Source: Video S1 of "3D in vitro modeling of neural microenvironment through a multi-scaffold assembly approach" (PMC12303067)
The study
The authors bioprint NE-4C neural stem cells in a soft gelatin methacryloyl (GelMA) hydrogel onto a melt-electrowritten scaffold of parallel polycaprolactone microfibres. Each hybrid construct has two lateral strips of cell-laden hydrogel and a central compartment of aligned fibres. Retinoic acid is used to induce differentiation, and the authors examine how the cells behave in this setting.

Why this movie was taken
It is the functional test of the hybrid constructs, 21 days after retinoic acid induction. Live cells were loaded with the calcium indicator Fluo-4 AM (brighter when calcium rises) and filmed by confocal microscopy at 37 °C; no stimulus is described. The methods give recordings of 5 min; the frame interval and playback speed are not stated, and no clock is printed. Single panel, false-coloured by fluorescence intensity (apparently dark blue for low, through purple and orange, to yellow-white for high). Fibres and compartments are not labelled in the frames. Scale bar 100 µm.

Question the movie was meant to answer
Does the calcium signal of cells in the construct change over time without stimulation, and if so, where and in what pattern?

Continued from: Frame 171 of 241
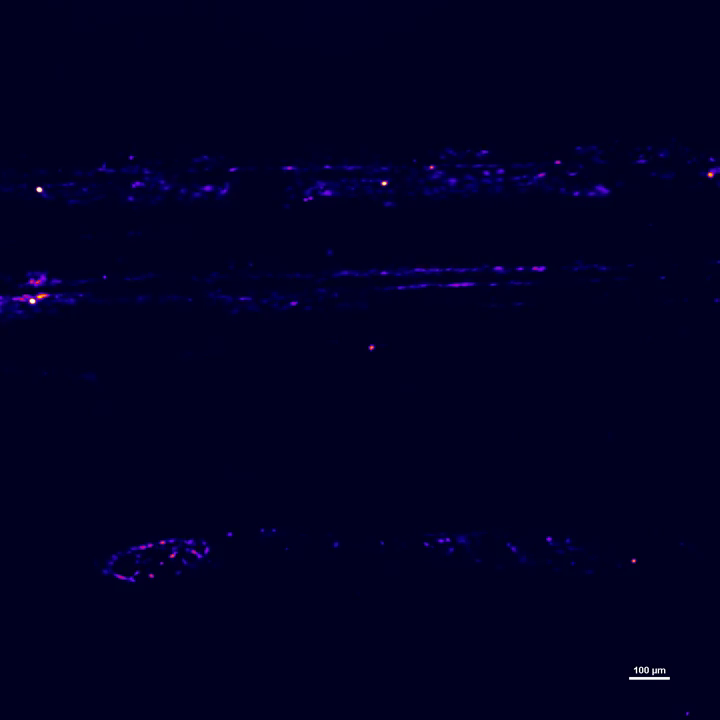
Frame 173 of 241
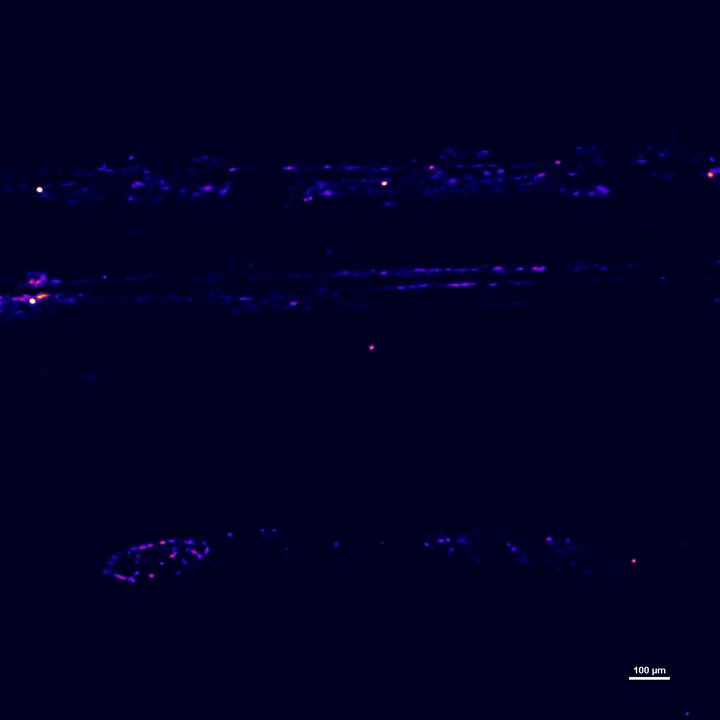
Cells active a moment ago are now clearing their calcium over these two steps, about two and a half seconds if the frames span five minutes, and no new transient clearly begins. Inside the oval, the cell that peaked near frame 170 has started to fall but still keeps its Fluo-4 signal above most neighbours, so its pumps now outpace release or entry. The cell at the broad band's outer edge that rose by frame 171 is already falling, which makes its event a short transient. The small cell in the loose group near the lower row stays quiet, without an immediate repeat.

Slight dimming among the faintest cells is widespread and within compression flicker. Such a short gap between onsets fits sparse, independently timed events, since only a few cells were active at any moment before, but it is too brief to indicate a population-wide pause.

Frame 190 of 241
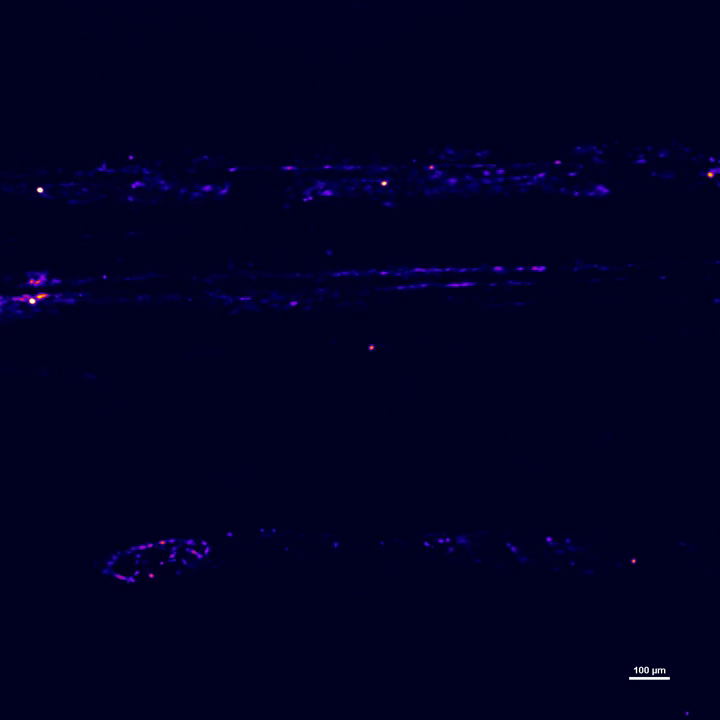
The cell near the broad band's end, on its inner edge, fires another brief calcium transient against a much quieter population. Its Fluo-4 signal starts to climb at frame 177, is strongest around 179 to 181 and has largely fallen back by 184. If the frames span five minutes, the event lasts roughly ten seconds. It follows earlier transients in the same cell at frames 51 and 114, so this cell repeats at intervals of about 80 seconds, and its latest response is smaller. The adjacent bright patch does not clearly rise with it, so the signal probably stays within that cell.

Inside the oval, the cell that peaked near frame 170 is back near its earlier level by about 178, showing a slow, reversible transient rather than lasting overload. The cell at the tip of the lower arc has a small event near 180, and another rim cell near 185.

In the paired rows, a spot on the lower row that was active near frame 52 rises again around frame 177, without recruiting its neighbours. Single cells thus keep recurring even as fewer of them are active. The brightest compact cells show no transient.

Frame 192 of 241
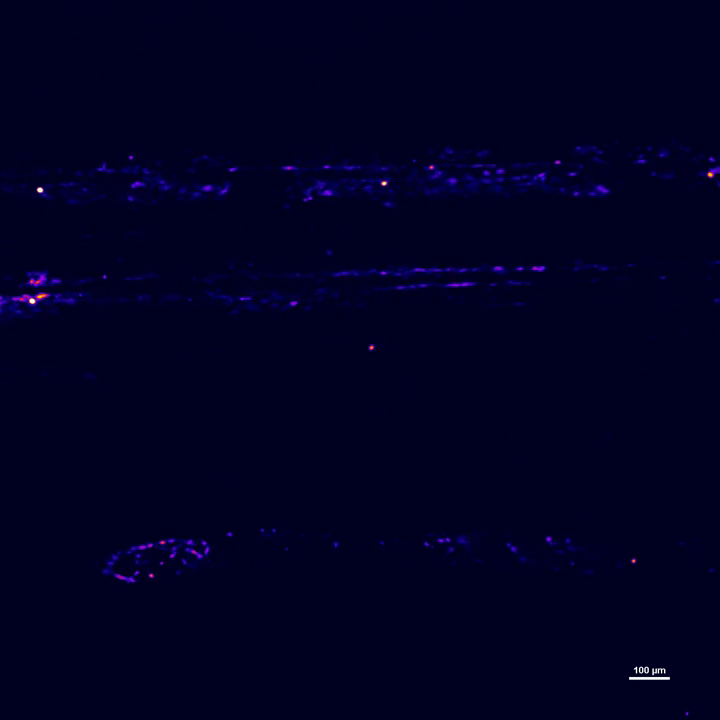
Most cells hold their calcium steady over these two steps, about two and a half seconds if the frames span five minutes. The band-end cell that fired around frames 179 to 181 does not repeat, the paired rows keep the same Fluo-4 pattern, and the oval cluster shows no clear new rise.

The exception is the cell at the far end of the sparse population, well away from the oval. It goes from no detectable signal at frame 190 to a faint but distinct one at 192, in the place where transients peaked at frames 15, 40, 66, 104 and 143. This is therefore probably another onset in a recurrent cell, weaker and later than the early rhythm would predict. Slower store refilling or less working dye would each explain that. Other differences among the dimmest cells are mostly within compression flicker.

This short quiet stretch is what sparse, independently timed events would produce, though it does not rule out weak coupling between cells.

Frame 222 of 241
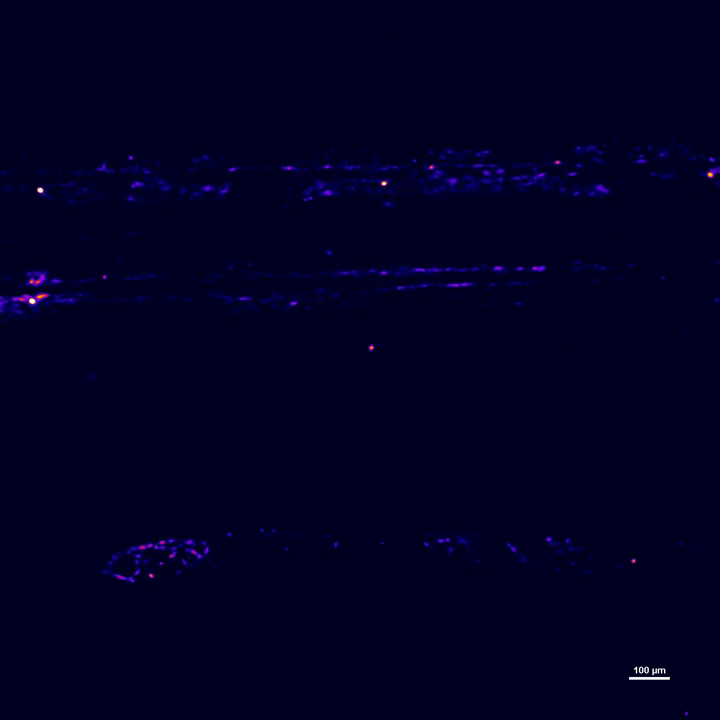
Most cells in the construct hold their calcium steady through this interval, about 37 seconds if the frames span five minutes, and only a handful of transients occur where a similar span early on held dozens. The far sparse cell peaks at frame 193 and returns to background by 199, completing a small transient. The low interior cell of the oval fires its fourth short event, peaking at frame 214 and almost gone by 217, with amplitude like its earlier ones. On the upper arc, one small rim cell rises sharply to a peak at frames 221 to 222. The oval therefore stays active while the rows and band are nearly silent, and the lower-row stretch near its bright segment does not respond again.

The row-end cluster cell, so regular early on, also stays quiet. The loss of activity could reflect partly emptied stores, light stress or gradual loss of working dye. The undiminished response of the interior cell argues that the indicator still works there, and the bright cluster at the row end has brightened rather than bleached. Slow drift in focus has changed which cells are seen at the two ends of the band and probably contributes.

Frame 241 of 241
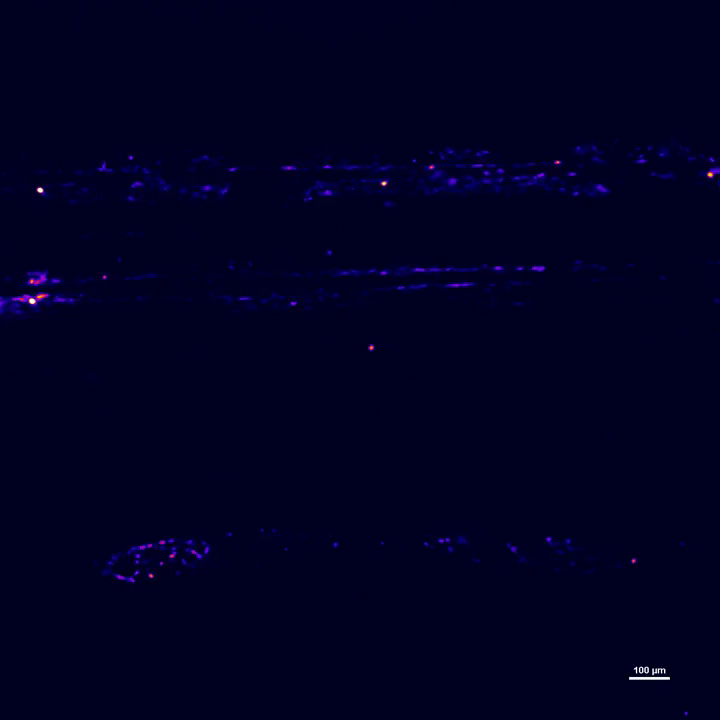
The construct ends the recording quietly, with the clearest new event inside the oval. An interior cell strengthens sharply around frames 231 to 235 and is much weaker by 238, a rise and clearance lasting about ten seconds if the frames span five minutes. It is the same cell that fired near frames 11, 132 and 169. The small upper-arc cell that peaked at frame 222 clears within several frames, so that was a discrete transient too. The paired rows and broad band otherwise hold their pattern. Slight fading of many dim cells could reflect bleaching, drift or compression.

Across the movie, then, unstimulated cells do change their calcium, in mostly local events along the rows, in the band and around the oval, without a visible wave or population-wide burst. Activity is dense at first and dwindles roughly tenfold, and some cells repeat on their own schedule, with intervals from about half a minute upwards. Recurrent store release suits this, but neuronal bursts remain possible; blocking sodium channels or emptying stores could separate these. The brightest compact cells mostly held or slowly gained signal, while the close pair in the band faded steadily, so brightness alone was not activity.

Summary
Differentiated NE-4C cultures probably contain neurons, glia and progenitors, which hold cytosolic calcium low and raise it by channel entry or store release. Here, scattered unstimulated cells did so at different times. Times assume 241 frames span five minutes.

From the first frames, cells in the band, rows and oval raised and cleared calcium independently. An upper-row stretch peaked near frame 27 (33 s), activity was densest around frames 30–54, and a band cell completed a 10–15 s transient around frames 60–70. Of about 310 bright signals that could be followed, roughly half showed at least one transient and about 50 showed more than one. Typical events lasted about 9 s at half height. Activity then declined: about 90 events in the first 40 frames, fewer than 10 in the last 40. The oval stayed active longest.

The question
Yes, with limits. Calcium signals change without stimulation, in the broad band, along the paired rows and around the oval. The pattern is local and asynchronous: the number of cells active together, and the timing of events in nearby cells, did not exceed what shuffled timings give. The clearest evidence is cells that rise, recover and do so again in the same place. The band-end cell peaks at frames 51, 114 and 180, an oval rim cell at 37, 100 and 156, and an interior oval cell at 68, 106, 161 and 214.

The movie does not identify the active cells as neurons or show synaptic connection. Slow time courses do not settle it, because striatal neurons and astrocytes both show slow, store-dependent oscillations (PMC3893197), and differentiating human midbrain stem cells show spontaneous transients that fall when stores are depleted (PMC5671755). Slower changes are less certain: signals fade at one end of the band and appear at the other, and the tissue shifts by 2–3 µm, as creep or focus drift would produce. The sharp interior-oval transients are too brief for that explanation.

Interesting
1. Some cells behave like independent slow oscillators. A cell in the bright cluster at one end of the rows peaks at frames 12, 37, 62, 83, 109 and 161, and a cell at the far end of the sparse population at 15, 40, 66, 104, 143 and 194. Their early interval is about 31 s, and later peaks become weaker and mostly farther apart. Cycles of IP3-driven release and store refilling could do this. High confidence in the repeats, low in the mechanism. Test with thapsigargin, tetrodotoxin and faster imaging, then βIII-tubulin/GFAP staining.

2. Activity falls about tenfold during five minutes. Cells whose baseline stayed stable also went quiet (23 events in the first 40 frames, none in the last 80), so drift out of focus is not the whole explanation. Light stress, emptied stores or reduced sensitivity to faint events are alternatives. Moderate confidence in the decline, low in the cause. Test with lower light, interrupted illumination and a potassium or ATP challenge at the end.

3. Oval cells stay active when the rows and band are nearly silent, perhaps because a rosette-like cluster or gel pocket differs in cell type or contact. In the lower row, two points about 12 µm apart took turns (frames 7 and 67 at one, 44 and 91 at the other), which could be two touching cells. Low confidence. Test with gap-junction and purinergic blockers, and N-cadherin and ZO-1 staining.

